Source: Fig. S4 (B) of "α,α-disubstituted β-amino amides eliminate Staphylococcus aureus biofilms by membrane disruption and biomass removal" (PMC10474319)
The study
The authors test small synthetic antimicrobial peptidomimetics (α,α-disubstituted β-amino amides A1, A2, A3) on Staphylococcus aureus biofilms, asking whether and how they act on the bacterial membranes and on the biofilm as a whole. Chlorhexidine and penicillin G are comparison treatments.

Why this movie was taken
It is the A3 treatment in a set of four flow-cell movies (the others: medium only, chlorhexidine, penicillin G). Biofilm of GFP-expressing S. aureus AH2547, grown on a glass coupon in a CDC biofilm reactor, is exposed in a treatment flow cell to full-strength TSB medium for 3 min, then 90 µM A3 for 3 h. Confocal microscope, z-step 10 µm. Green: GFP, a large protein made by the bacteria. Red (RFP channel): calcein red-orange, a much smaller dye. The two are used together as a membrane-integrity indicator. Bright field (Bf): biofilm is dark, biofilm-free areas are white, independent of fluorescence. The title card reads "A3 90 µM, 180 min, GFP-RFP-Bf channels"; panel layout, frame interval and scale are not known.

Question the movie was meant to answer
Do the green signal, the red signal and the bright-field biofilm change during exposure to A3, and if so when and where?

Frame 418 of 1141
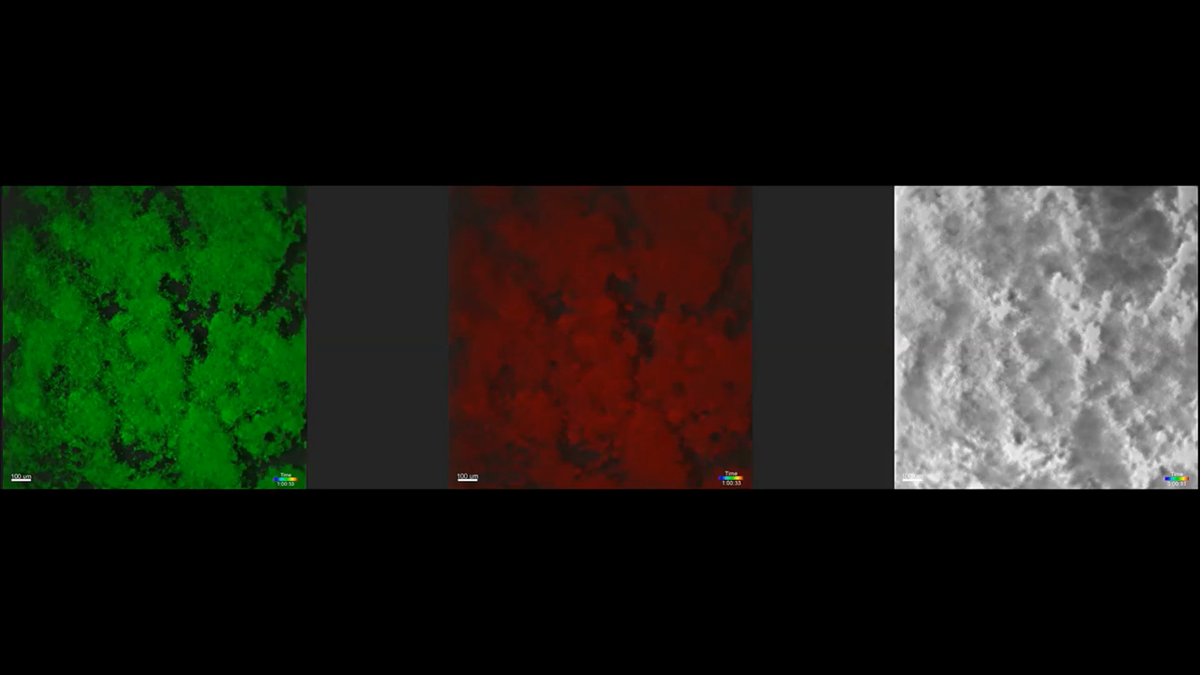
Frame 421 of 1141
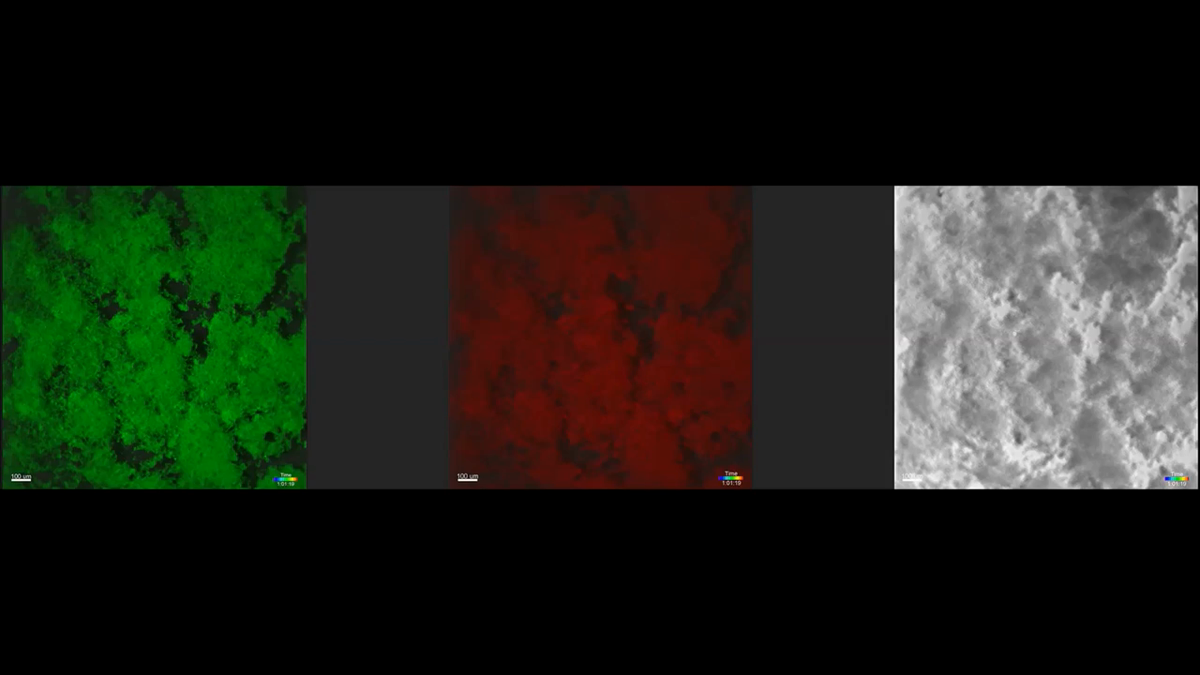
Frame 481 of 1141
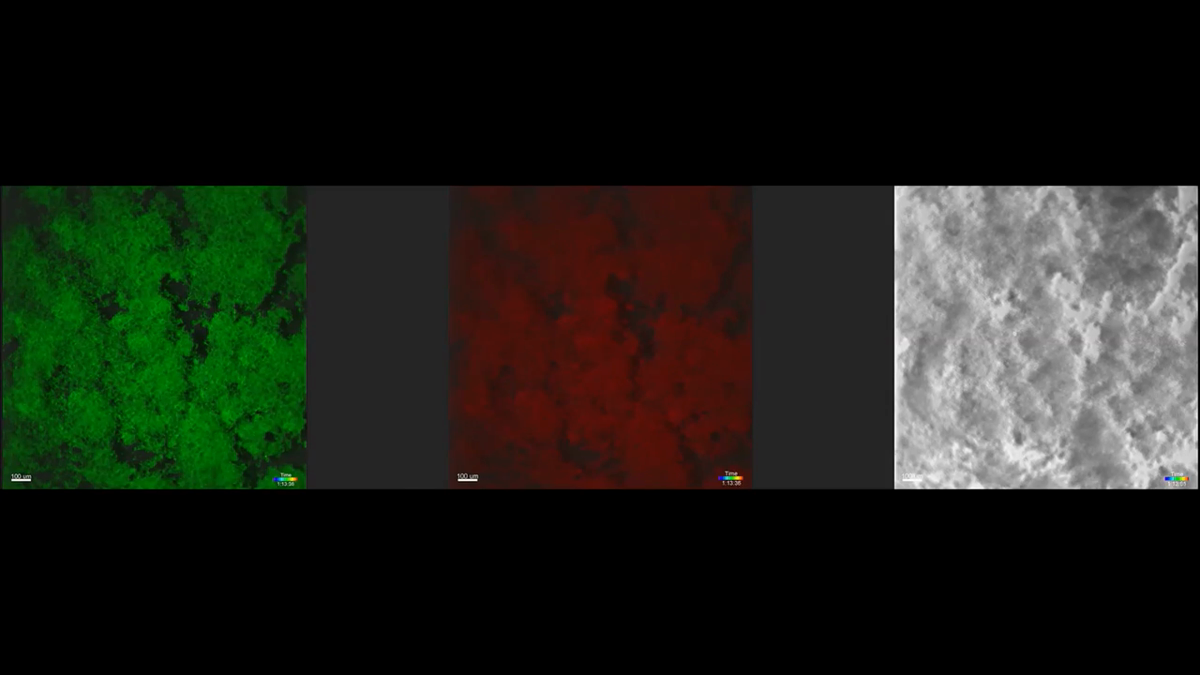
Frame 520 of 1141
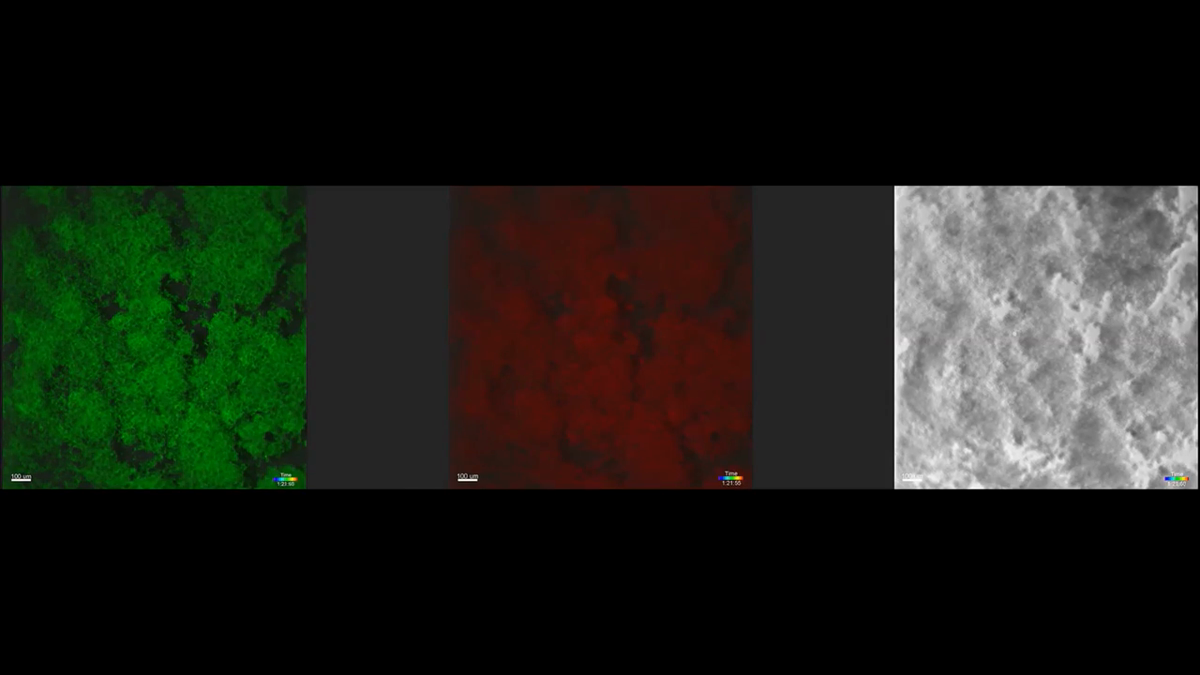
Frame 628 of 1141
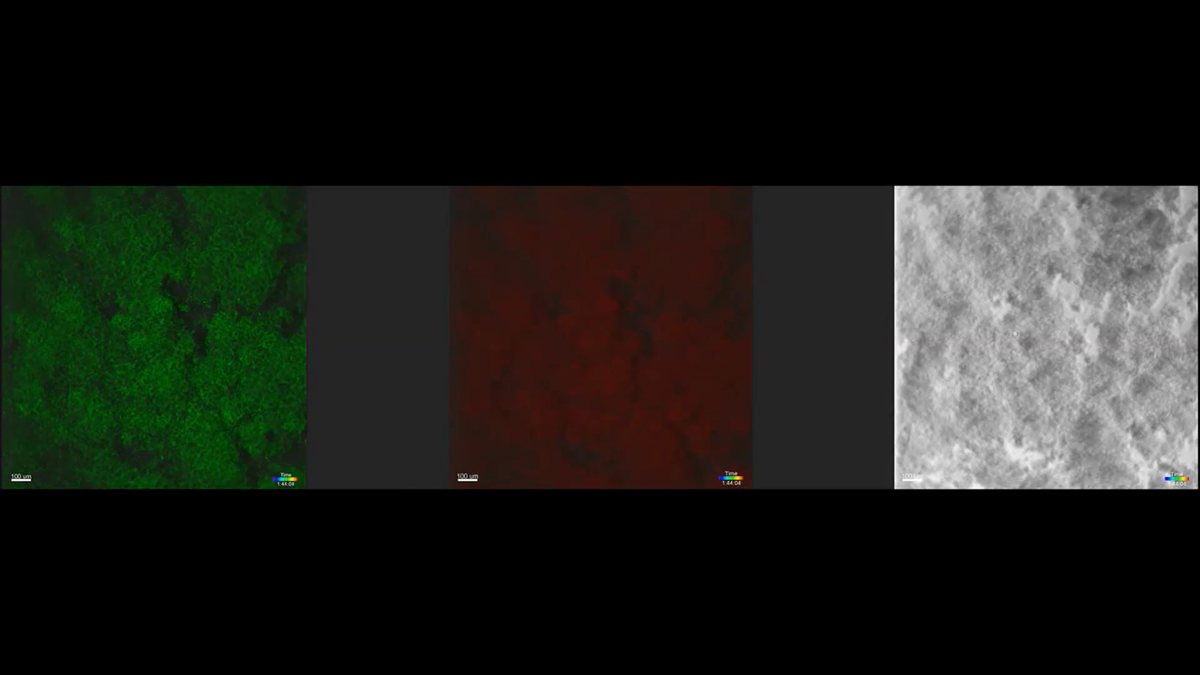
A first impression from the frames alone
A lull followed by an accelerating second phase that no longer discriminates by molecule size. Seen: both markers hardly change between about 20 and 35 min, then fall faster with time, and from about 1 h to 1 h 45 min they drop in near-constant proportion. Known: bleaching and passive efflux normally slow with time. Medium-only keeps about four fifths of its GFP at two hours. Inference: a second process starts about an hour after the first hit, such as autolysin activation, slow growth of wall defects, or A3 accumulating past a threshold. Two-step killing (a sublethal leak, then self-lysis) would explain both the delay and the loss of size selectivity.

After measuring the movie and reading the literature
Drug-hit biofilm pauses before losing both dyes
In one movie of a Staphylococcus biofilm given the drug A3, the small red dye and, less so, the large green protein dim in a brief step, hold almost steady for about a quarter of an hour, and then both fade ever faster at about the same proportional rate while the bacterial mass turns grainy and more transparent.

What causes the second phase is untested: these files hold one A3 movie and no drug withdrawal, autolysin mutant or effluent data. The time course itself is clear. Both signals step down at about 10-20 min, calcein about three times faster than GFP, while the thick regions darken in bright field (optical density 0.60 to 0.77). At 20-35 min loss falls to 0.05/h for GFP and about 0.2/h for calcein, no faster than medium alone. It then accelerates: GFP 0.25/h at 35-50 min, 1.04 at 60-75, 1.76 at 90-105. Step, lull and second phase appear in 276 of 277 tiles for GFP and 271 of 277 for calcein, and GFP accelerates in 277 of 277.

A fixed display curve cannot explain this: at one displayed GFP level the rate is 0.06/h at 27 min and 1.35/h at 90 min. Drift is under a pixel to 82 min.

Size selectivity also goes. The calcein/GFP rate ratio exceeds 1.25 in 277 of 277 tiles early and lies within 0.8-1.25 in 257 of 277 at 60-100 min. A flat ratio could also come from GFP leaking into the red channel. Red grain does not follow the rise in GFP grain and tile ratios vary widely, which makes that unlikely as the main source, but compression limits the test.

Delayed failure of the cell envelope is the best-supported inference: bright field clears from about 40 min along with GFP, and 90% of tiles begin within 56-69 min. Several results restrain it. Tiles away from gaps start somewhat later, so accumulation remains possible. Chlorhexidine shows its own later step, lull and proportional loss (322 of 322 tiles for GFP in windows fitted to it, but 50 of 322 in A3's windows) without comparable clearing, so equal fading does not require lysis. Medium alone shows equal fading after 140 min that recovers, apparently focus. Penicillin G lacks the first GFP step.

The paper already states that both markers fade together after 60 min, before dispersal. It does not mention the step, lull or acceleration, and Fig. 6 samples hourly. Fig. 5's mean 1-log killing at 1 h is not significant. The nearest other paper opened, on melimine and Mel4, has ATP loss in minutes and optical-density loss at 6.5 h in planktonic S. aureus. What is left as new is the time course in an intact biofilm with two marker sizes. Decisive test: withdraw A3 at 25-30 min in wild type and an atl mutant, with single-dye controls.

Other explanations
- Slow A3 accumulation or penetration, with surface loss hidden in a projected thick stack. For: tiles far from gaps start later (rho 0.40) and halve later (rho 0.34); rendering unknown, z-step 10 um. Against: onset spread is narrow, every brightness class lulls, early step field-wide. A threshold form cannot be excluded. 0.25 as main cause.
- GFP bleed-through or red background, making the late calcein curve follow GFP. For: flat ratio at 60-105 min; no single-dye control found. Against: GFP grain rises 0.124 to 0.183 from 30 to 105 min while red grain does not (0.094 to 0.088), fine red-green correlation falls 0.84 to 0.40, and tile red/green ratios span 0.45-0.77 at 60 min. Video compression may blunt this test. As main source of the equal rates 0.15-0.2; it would remove the size claim, not the two-phase GFP curve.
- Biomass removal (the paper's additional cause). For: optical density keeps falling. Against: landmarks within 0.7 px to 82 min while GFP falls to 54%. Main cause at 60-105 min 0.1; important later.
- Z drift or defocus. For: gives equal fading in late TSB (0.72 and 0.64/h at 140-160 min). Against: A3 structure stays sharp and signal never returns. 0.05.
- Bleaching. TSB GFP about 0.1/h, calcein slowing. Under 0.03, assuming equal exposure (unverified).
- Display curve. Rejected for the shape.
- GFP quenching by pH or energy loss. May add to the first step; untested. Under 0.1 for phase two.

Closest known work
- PMC10474319 (source, opened): same simultaneous fading after 60 min. Left as new: the early calcein-biased step with bright-field darkening, the lull at the medium-only rate, the acceleration, and a weaker, later version in CHX.
- PMC6663011 (nearest other paper opened): planktonic S. aureus with melimine and Mel4: depolarisation in 30 s, ATP out at 2 min, DNA/RNA from 10 min (melimine), optical-density loss at 6.5 h, autolysins released more by Mel4. Same order, early small-solute loss then late lysis; differs in agent, planktonic cells, much longer lag, no pair of size markers, no lull.
- PMC3402425 (abstract only): proton gradient and wall teichoic acid control AtlA autolysis; a possible mechanism, not tested here.
- PMC13420454 (abstract only): time-resolved single-cell peptide effects with different kinetics, in E. coli.
Searches for calcein/GFP time-lapse in biocide-treated biofilms gave nothing closer; only open PMC titles and abstracts were covered.

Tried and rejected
Display curve (level-matched rates); frame noise; lateral drift; bleaching (TSB). Penetration from gap edges: a weak modifier, not excluded. Bleed-through: tested by fine structure and tile ratios, unlikely as main source but not excluded. A shared A3/CHX clock: rejected (50 of 322 CHX tiles pass A3's windows for GFP). Red floor cannot be fixed exactly; results to 105 min hold at 36 and 39.5, later ones do not.

